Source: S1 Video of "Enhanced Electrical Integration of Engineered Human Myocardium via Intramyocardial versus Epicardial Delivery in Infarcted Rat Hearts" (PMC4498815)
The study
The authors derive cardiomyocytes from human embryonic stem cells, deliver them to infarcted rat hearts as dispersed cells, small tissue particles or larger patches, and test whether the grafts connect electrically with the host heart. The cells carry a genetically encoded calcium sensor so that graft activity can be told apart from that of the host.

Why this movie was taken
It is part of the basic description of the cells in the dish, before any tissue is built or implanted. It shows cardiomyocytes from the RUES2 human embryonic stem cell line, engineered to express GCaMP3, in a 2D monolayer under a 4x objective. No drug treatment or electrical pacing is mentioned for this movie. There is one panel: bright-field (grey) first, then the imaging is switched to green fluorescence. Green is GCaMP3, brighter when calcium inside the cells rises. The file has 420 frames; the frame interval is not stated, and no scale bar or clock is visible in the frames supplied.

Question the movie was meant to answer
Does the monolayer show movement in bright-field and changes in the calcium signal in fluorescence, and if so, with what pattern in space and time?

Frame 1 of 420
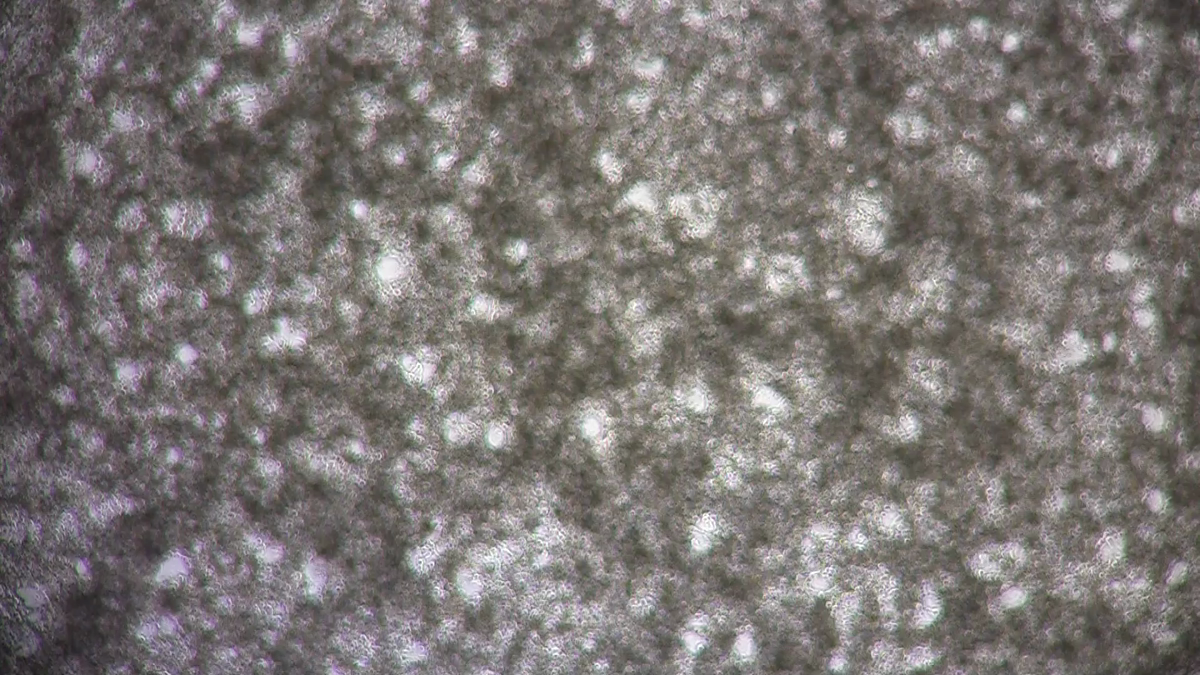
These human cardiomyocytes, derived from RUES2 embryonic stem cells, form a crowded sheet that is probably electrically continuous, though nothing here tests that yet. In stem-cell-derived cardiomyocytes generally, immature pacemaker-like currents let some cells depolarise without a stimulus, and gap junctions pass the depolarisation to their neighbours. In each cell the action potential opens L-type calcium channels, and the entering calcium triggers further release from the sarcoplasmic reticulum. Calcium then binds troponin C so that myosin can pull on actin, and the cell relaxes as SERCA and the sodium-calcium exchanger clear it. GCaMP3 binds the same calcium pool and brightens, so bright-field can show the mechanical output and fluorescence the trigger. With no pacing mentioned, any rhythm would have to come from the cells themselves, and its spread would show how well they are coupled.

At this moment the sheet is confluent or nearly so: small refractile cell bodies pack the whole field, with darker tracts where cells are probably piled thicker. The scattered bright spots are probably thin places or small gaps, or rounded, loosely attached cells. A single unlabelled image cannot tell whether the cells are contracted or relaxed, and calcium is not yet being reported.

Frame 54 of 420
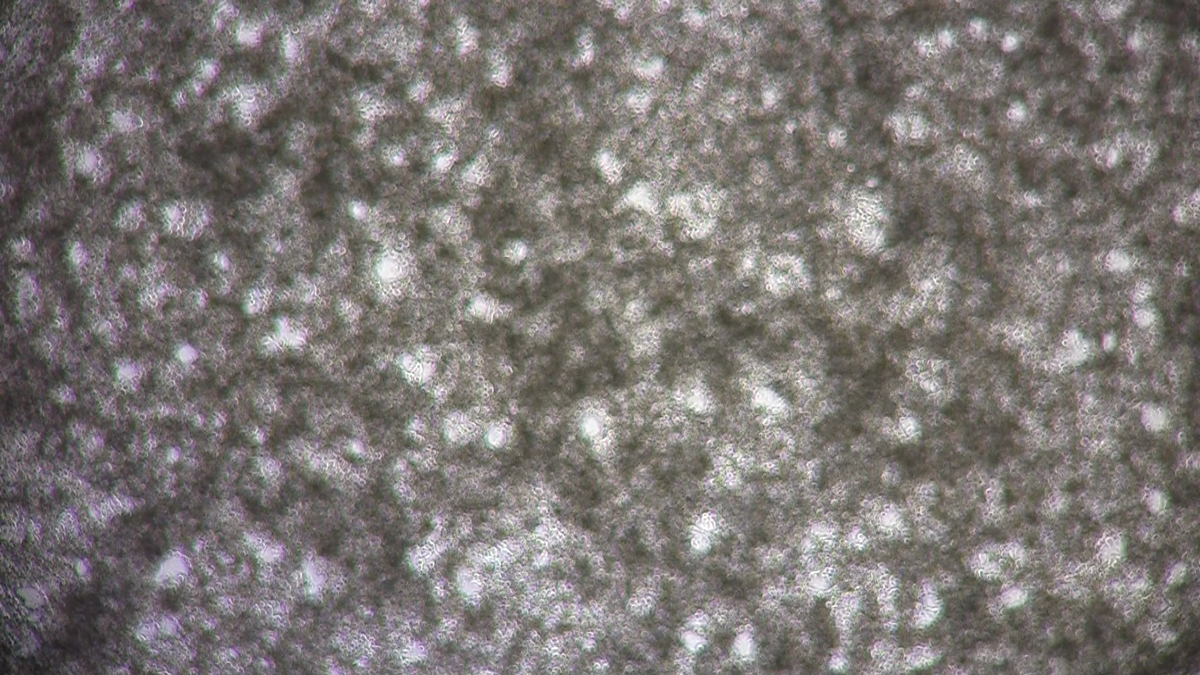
The monolayer is beating: over this interval it goes through two contraction cycles, one about every 27 frames. The gaps, rounded cells and dense tracts keep their places on average, so nothing is migrating or detaching, but almost every part of the sheet is pulled aside and returns. The excursion is typically near 10 µm and reaches about 17 µm in the middle and upper left, taking the magnification of the paper's 4x microwell movie. The movement is far above frame-to-frame jitter, and neighbouring regions move at different phases, so it is not the whole dish shaking.

The shortening does not happen everywhere at once. It sweeps obliquely as a band from the lower left toward the upper right, and cells ahead of and behind it are stretched while those within it shorten. That is the expected pattern if gap-junction current passes excitation from one group of myocytes to the next and each group then contracts. With no pacing mentioned, the rhythm is probably the culture's own. Whether a calcium rise travels with the shortening awaits the GCaMP3 signal.

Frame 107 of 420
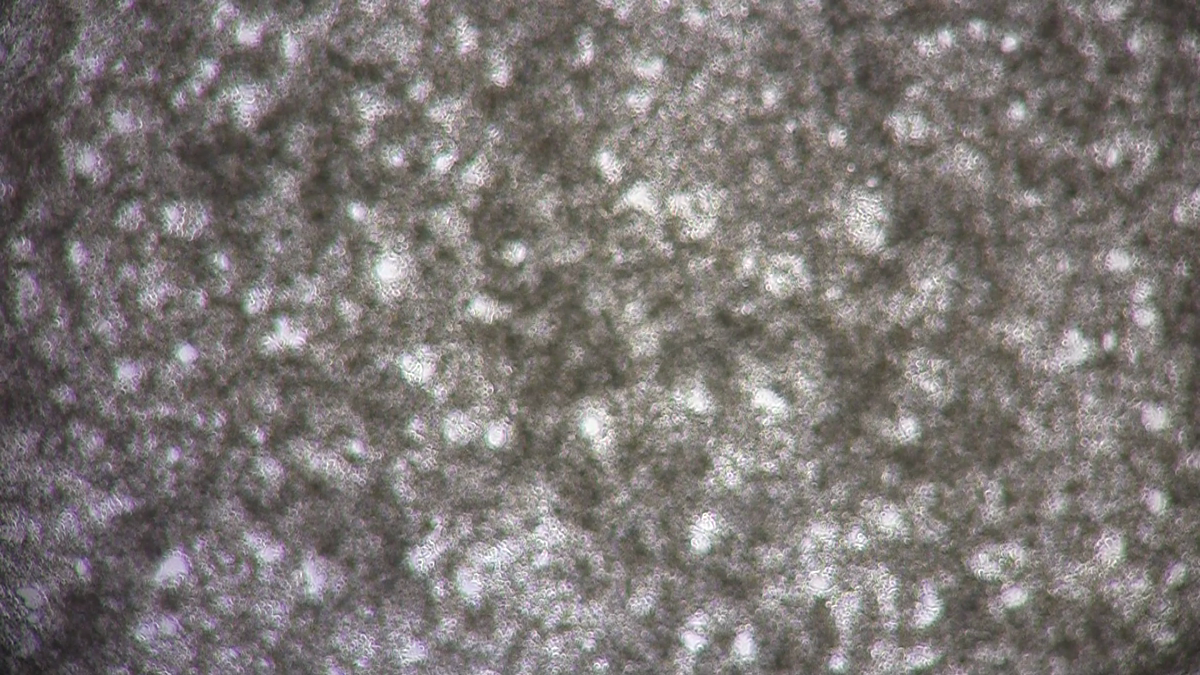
The sheet beats twice more with the same period, size and spread, so contraction is a steady rhythm and not a chance twitch. Its thin spots and dense tracts return to the same places after every cycle, so no net contracture, tearing or detachment builds up. The dense central tract and the landmarks around it are pulled furthest, by up to about 17 µm, while other areas move several micrometres at their own moment in the cycle.

Each region is drawn one way faster than it drifts back. Active cross-bridge pulling by a passing band of contracting cells, followed by slower recoil, would do this: as calcium falls and cross-bridges detach, strained titin, cell junctions and the attached matrix probably return the cells to their resting positions. A cell can also be dragged by its neighbours, so motion alone does not prove that every cell contracts, and non-myocytes may be carried along. GCaMP3 could show which areas have calcium transients of their own.

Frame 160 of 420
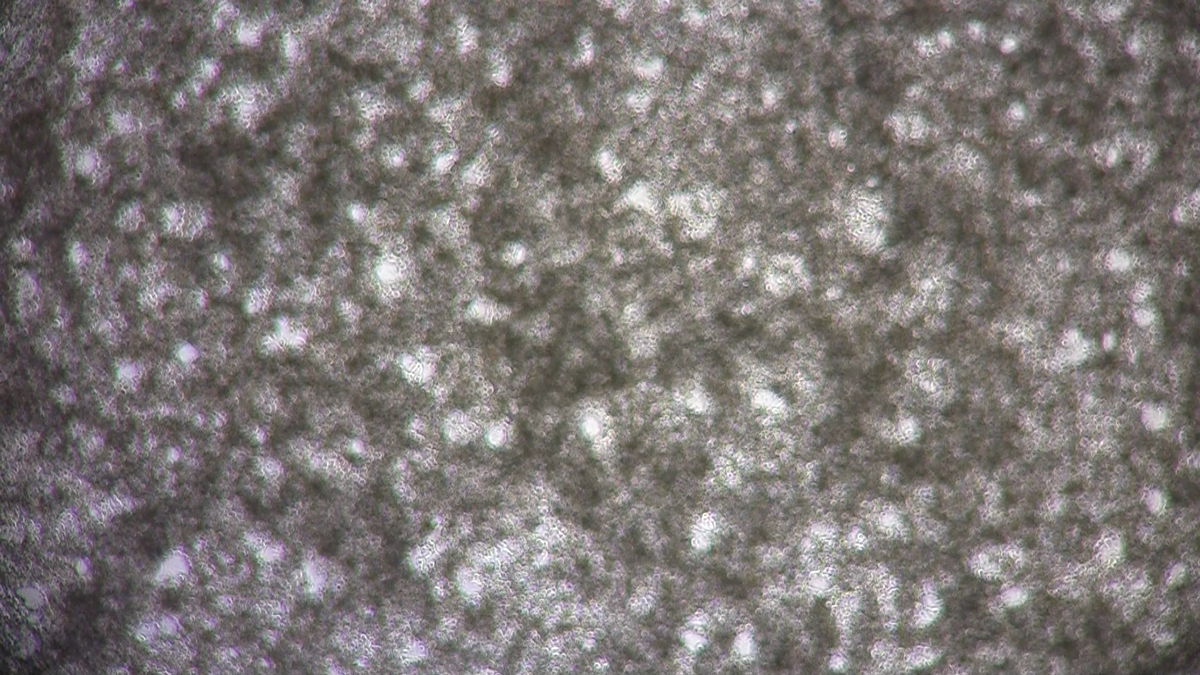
The monolayer completes about two further beats, and the band of shortening again passes from the lower left toward the upper right with unchanged timing. The distance from one band to the next is about 1.4 mm at the assumed magnification, less than the height of the field, so one part of the sheet is contracting while another relaxes. The rounded body beside the dense central tract moves with its surroundings in this cycle, and the same landmarks come back each time, which excludes migration or progressive contracture.

So short a spacing, with the wave advancing only about 50 µm per frame, means that activation is handed on slowly relative to how often the cells beat. Immature cells with much of their sodium current inactivated, few gap junctions or interspersed non-myocytes could each slow it. The constant route favours a stable source outside the view, either a pacemaker site or a re-entrant circuit. Whether calcium rises along the same path is not yet reported.

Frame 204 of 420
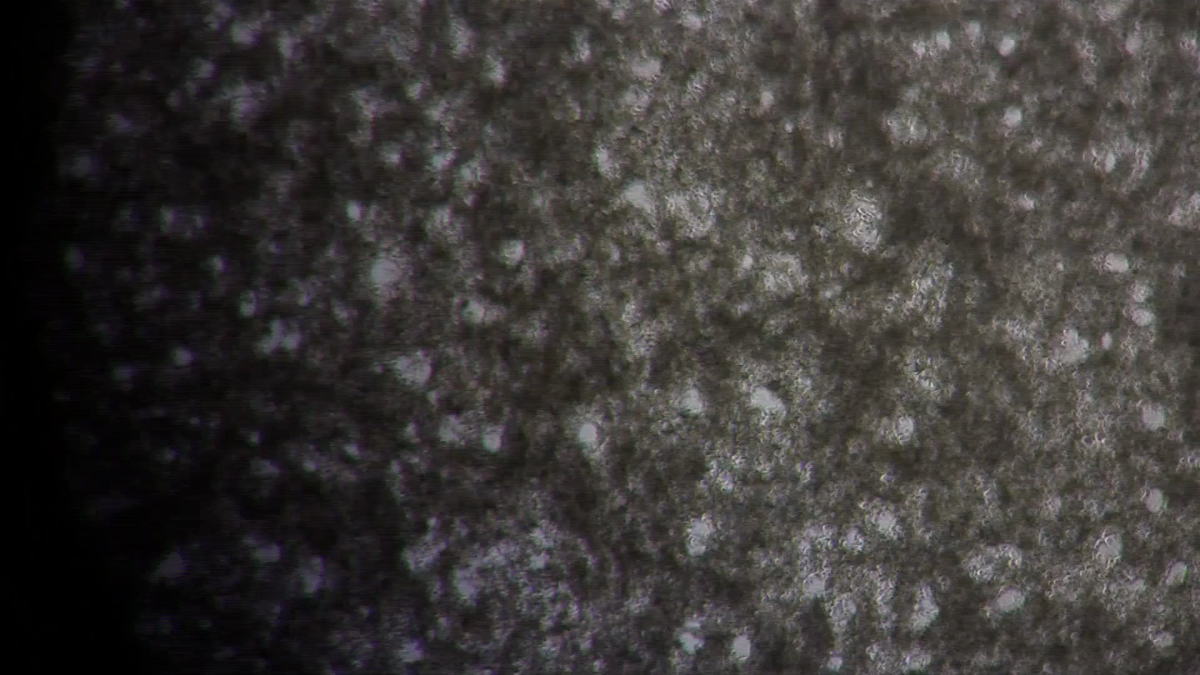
The monolayer keeps beating on the same 27-frame rhythm right up to the change of light path. Contraction bands continue to pass toward the upper right, with no change in size or timing since the start, and the landmarks that dim first are still displaced by the amount their place in the cycle predicts. The sudden darkening that advances across the sheet from one side is the light path being switched toward fluorescence, not a calcium wave: it darkens cells and cell-free gaps alike, crosses the field within a few frames and is far faster than the contraction band.

GCaMP3 is not yet being reported, because the remaining contrast is still transmitted light. The switch should not disturb the cells' calcium cycling. Because contraction travels as a band, well-coupled myocytes should show calcium rising in a band too, rather than together across the sheet, and on the same period.

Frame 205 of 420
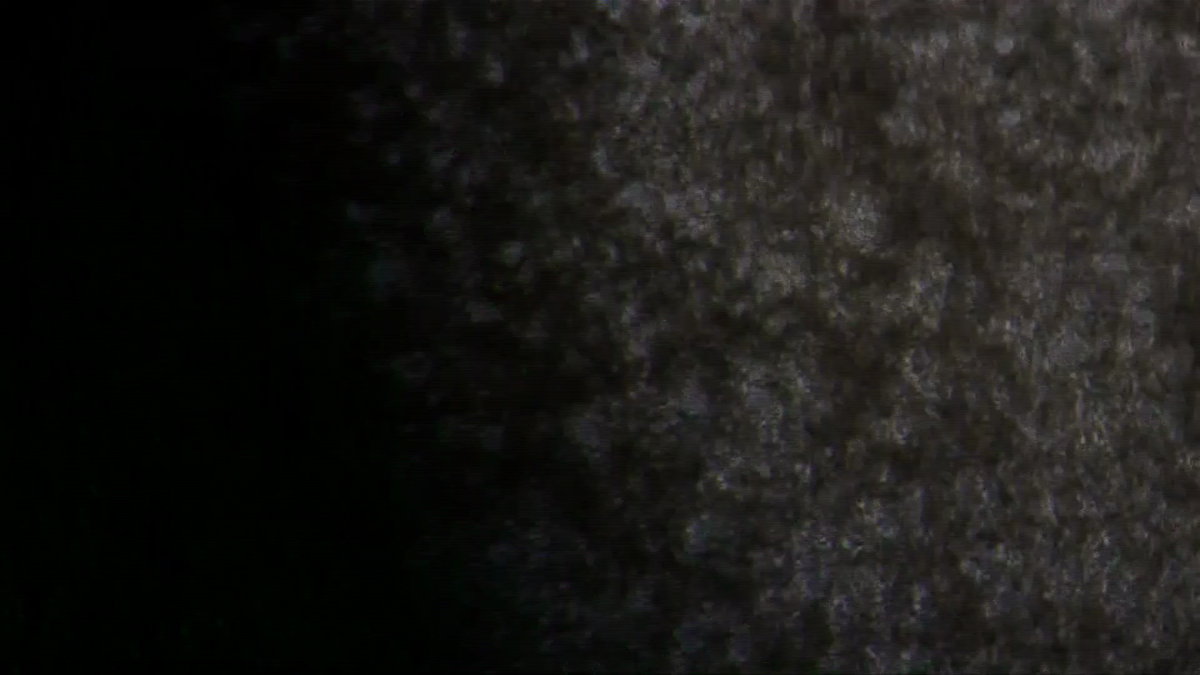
The monolayer shows no readable biological change in this single-frame step. The shadow of the light-path switch advances further across the sheet, hiding cells and gaps alike, and the landmarks still lit are smeared, probably by the switch or video compression, so their blurring cannot be taken as contraction.

The darkened cells give almost nothing above background, with at most a trace of signal too faint and shapeless to assign to GCaMP3. This darkness does not show that the cells are quiescent or low in calcium, because the fluorescence excitation may not yet be reaching them. Even once it does, a dim sheet would be expected between beats: GCaMP3 fluoresces weakly at resting calcium and brightens when calcium-bound calmodulin engages its M13 peptide and reshapes the fluorophore's surroundings. The first useful test will therefore be a rise and fall in brightness under steady excitation, not the initial appearance of signal.

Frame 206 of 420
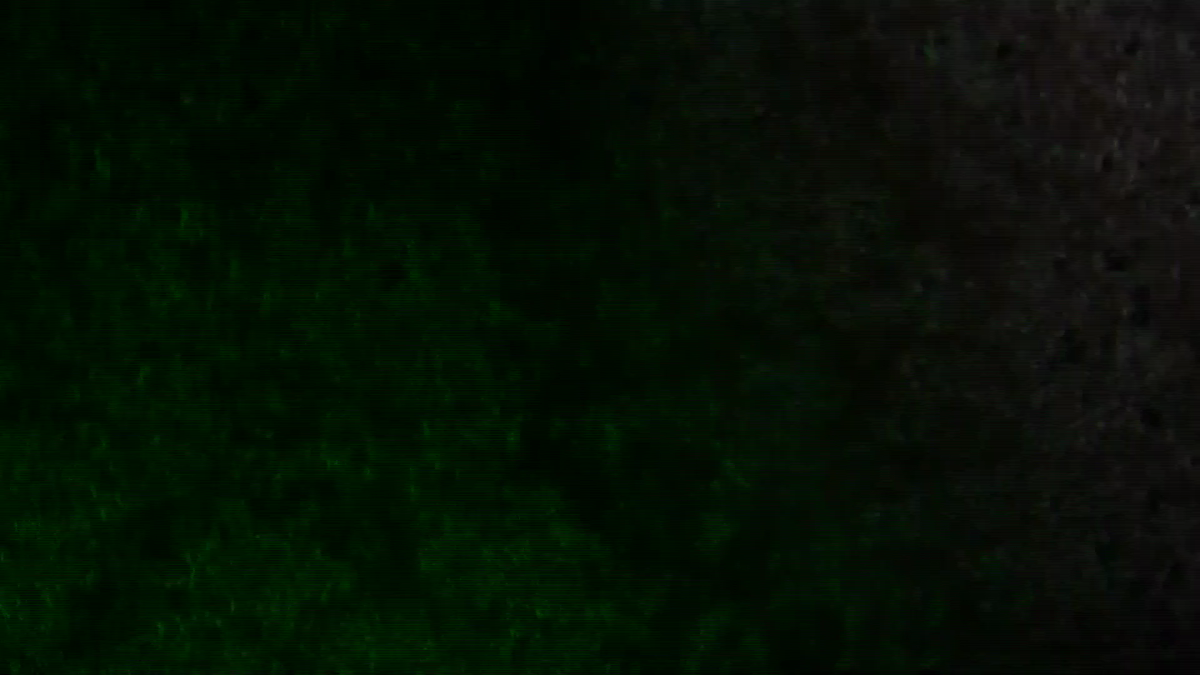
The cardiomyocytes are now seen through the green detection path, but the faint textured glow on the side that went dark first cannot yet be credited to GCaMP3. Its brighter spots tend to lie where the sheet was bright in transmitted light, at thin places and gaps, so residual lamp light passing the emission filter is the likelier source. Sensor signal would be expected mainly from the cells and thicker tracts, which looked dark before. The match is weak in so dim a frame, and some sensor glow could be mixed in.

The glow also follows the path of the optical switch, so it does not mark calcium rising or spreading from that side. The far side is still partly lit as before. At resting calcium, a small fraction of GCaMP3 is probably calcium-bound and the unbound form is itself weakly fluorescent, so resting cells would add only a faint haze. Neither calcium nor contraction can be read at this step.

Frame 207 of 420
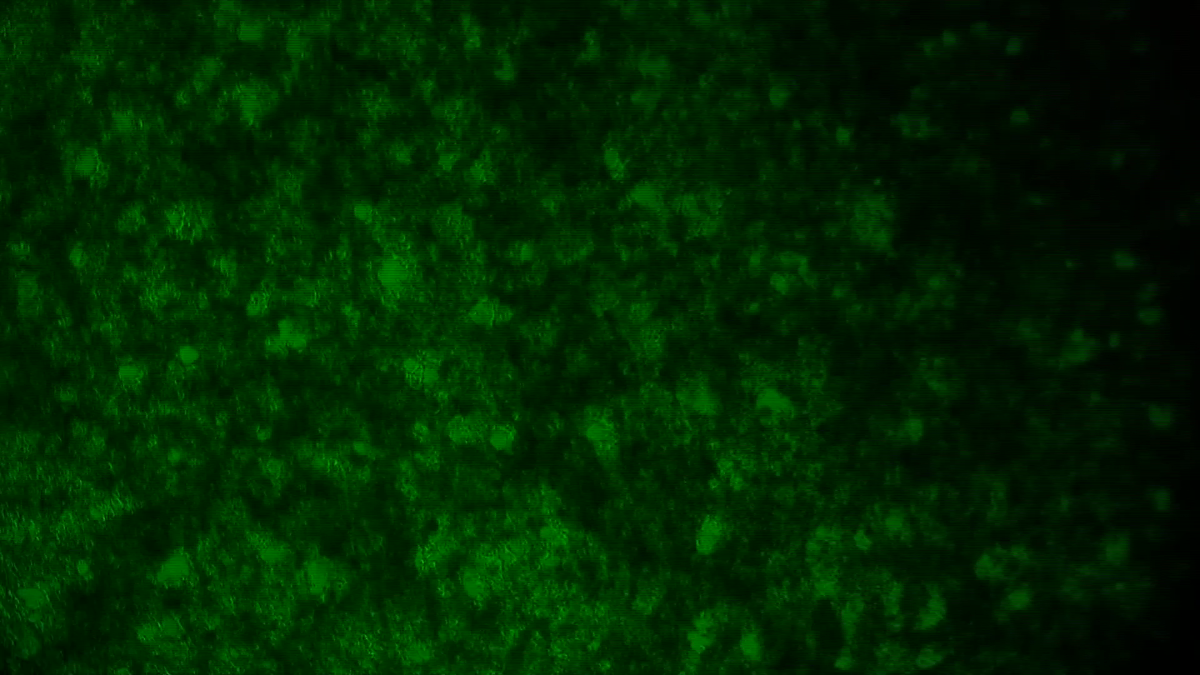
The cells that appear across most of the sheet are the bright-field picture seen through the green filter, not a map of GCaMP3. Nearly every compact bright body coincides with a spot that was bright in transmitted light: a gap, thin place or refractile rounded cell. The dense tracts, which should hold the most sensor, are dark. The sudden brightening is therefore lamp light and camera exposure, still filling the field in the direction of the switch, and says nothing about cytosolic calcium.

Any true GCaMP3 light is buried beneath it. Differences between bright and dim bodies cannot be read as sensor expression, calcium overload or stress. What this view can still carry is mechanical: the landmarks are displaced about as the established rhythm predicts for this moment, so the sheet has not stopped contracting during the switch.

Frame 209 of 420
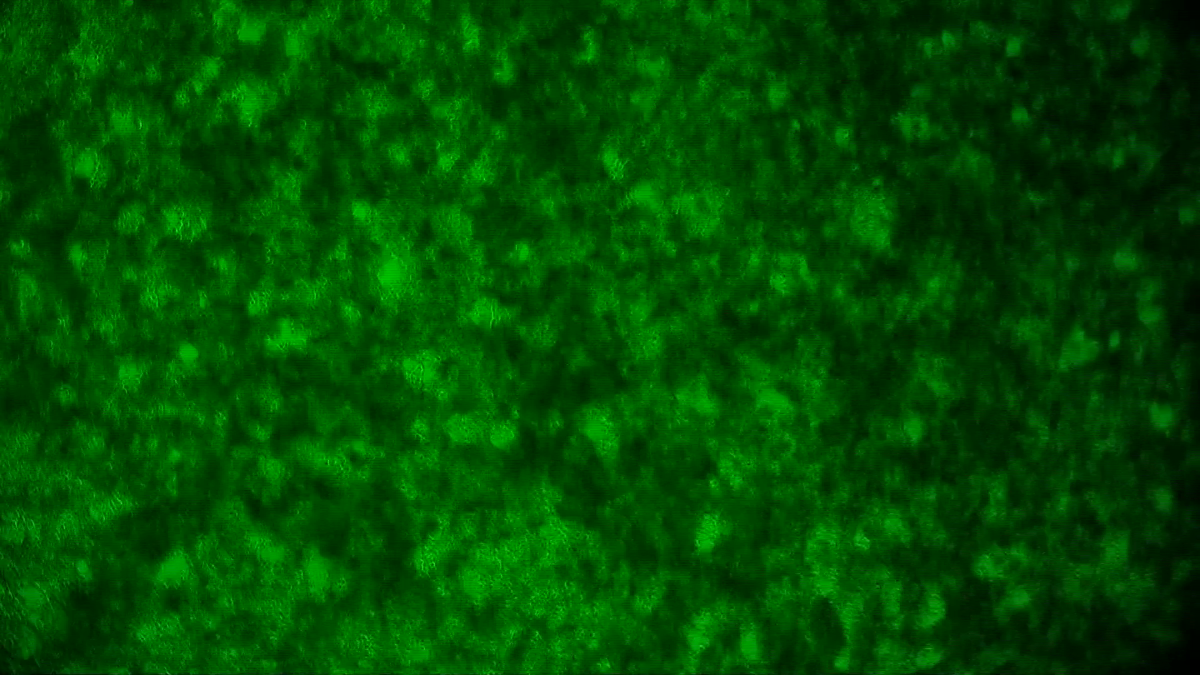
The sheet shows no readable calcium upstroke here. Brightness doubles over two frames, but the pattern is still that of the transmitted-light landmarks, with gaps and thin places bright and dense tracts dark, so camera exposure adjusting to filtered lamp light explains the rise. L-type entry and sarcoplasmic reticulum release would brighten the cell-rich tracts, not the gaps between them. The dimmer far side is the last part of the field to be lit and gives no direction of calcium spread.

Contraction, by contrast, continues. The landmarks shift by amounts that fit the same travelling band of shortening, within a fraction of a frame of the rhythm kept since the start. Excitation and contraction are therefore probably uninterrupted, and calcium is presumably still cycling unseen. It will become measurable only when the lamp light is gone.

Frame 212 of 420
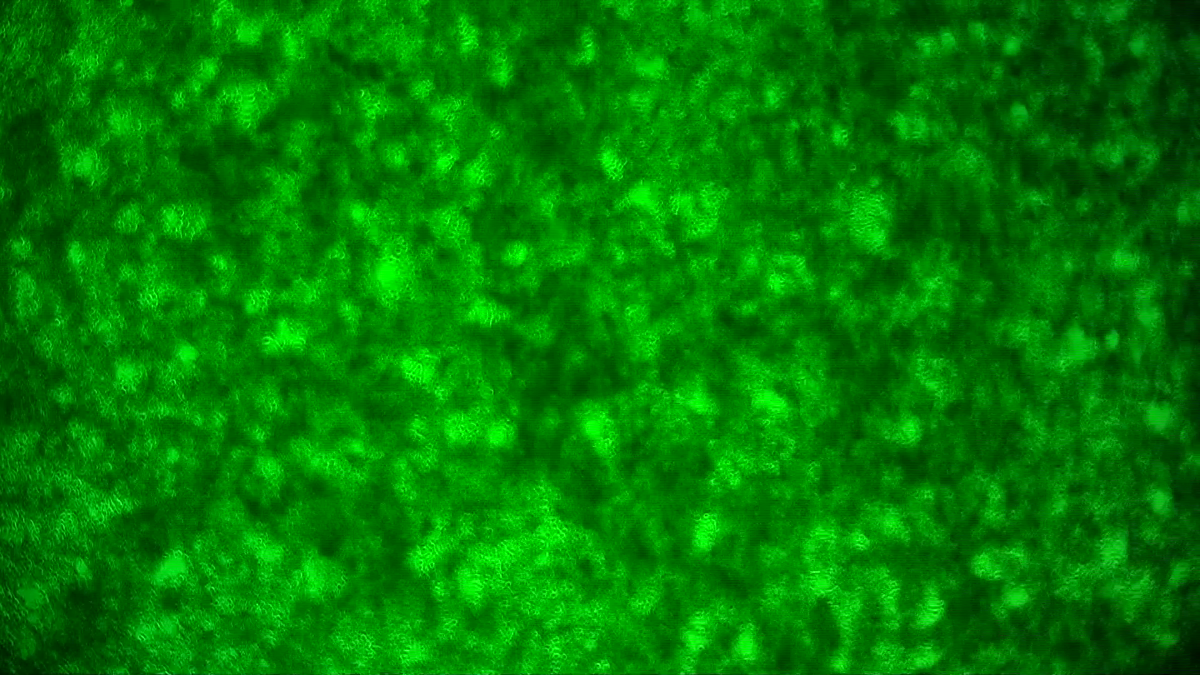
The myocytes go on contracting while the picture brightens, but the brightening itself is not calcium. Bright and dim areas rise together and match the transmitted-light landmarks even more closely than before, and the uneven climb, with a pause and then a jump, is how a camera steps its exposure. A shared calcium rise would also contradict the contraction pattern, in which parts of this sheet shorten while others relax.

The landmarks keep being displaced on the 27-frame rhythm, so the travelling band of shortening has not paused. No wavefront of GCaMP3 can be resolved, because the sensor's light is swamped; that leaves calcium unmeasured rather than absent. In cardiomyocytes such movement requires calcium to reach troponin C in each group of cells as the band passes, so transients are probably running underneath.

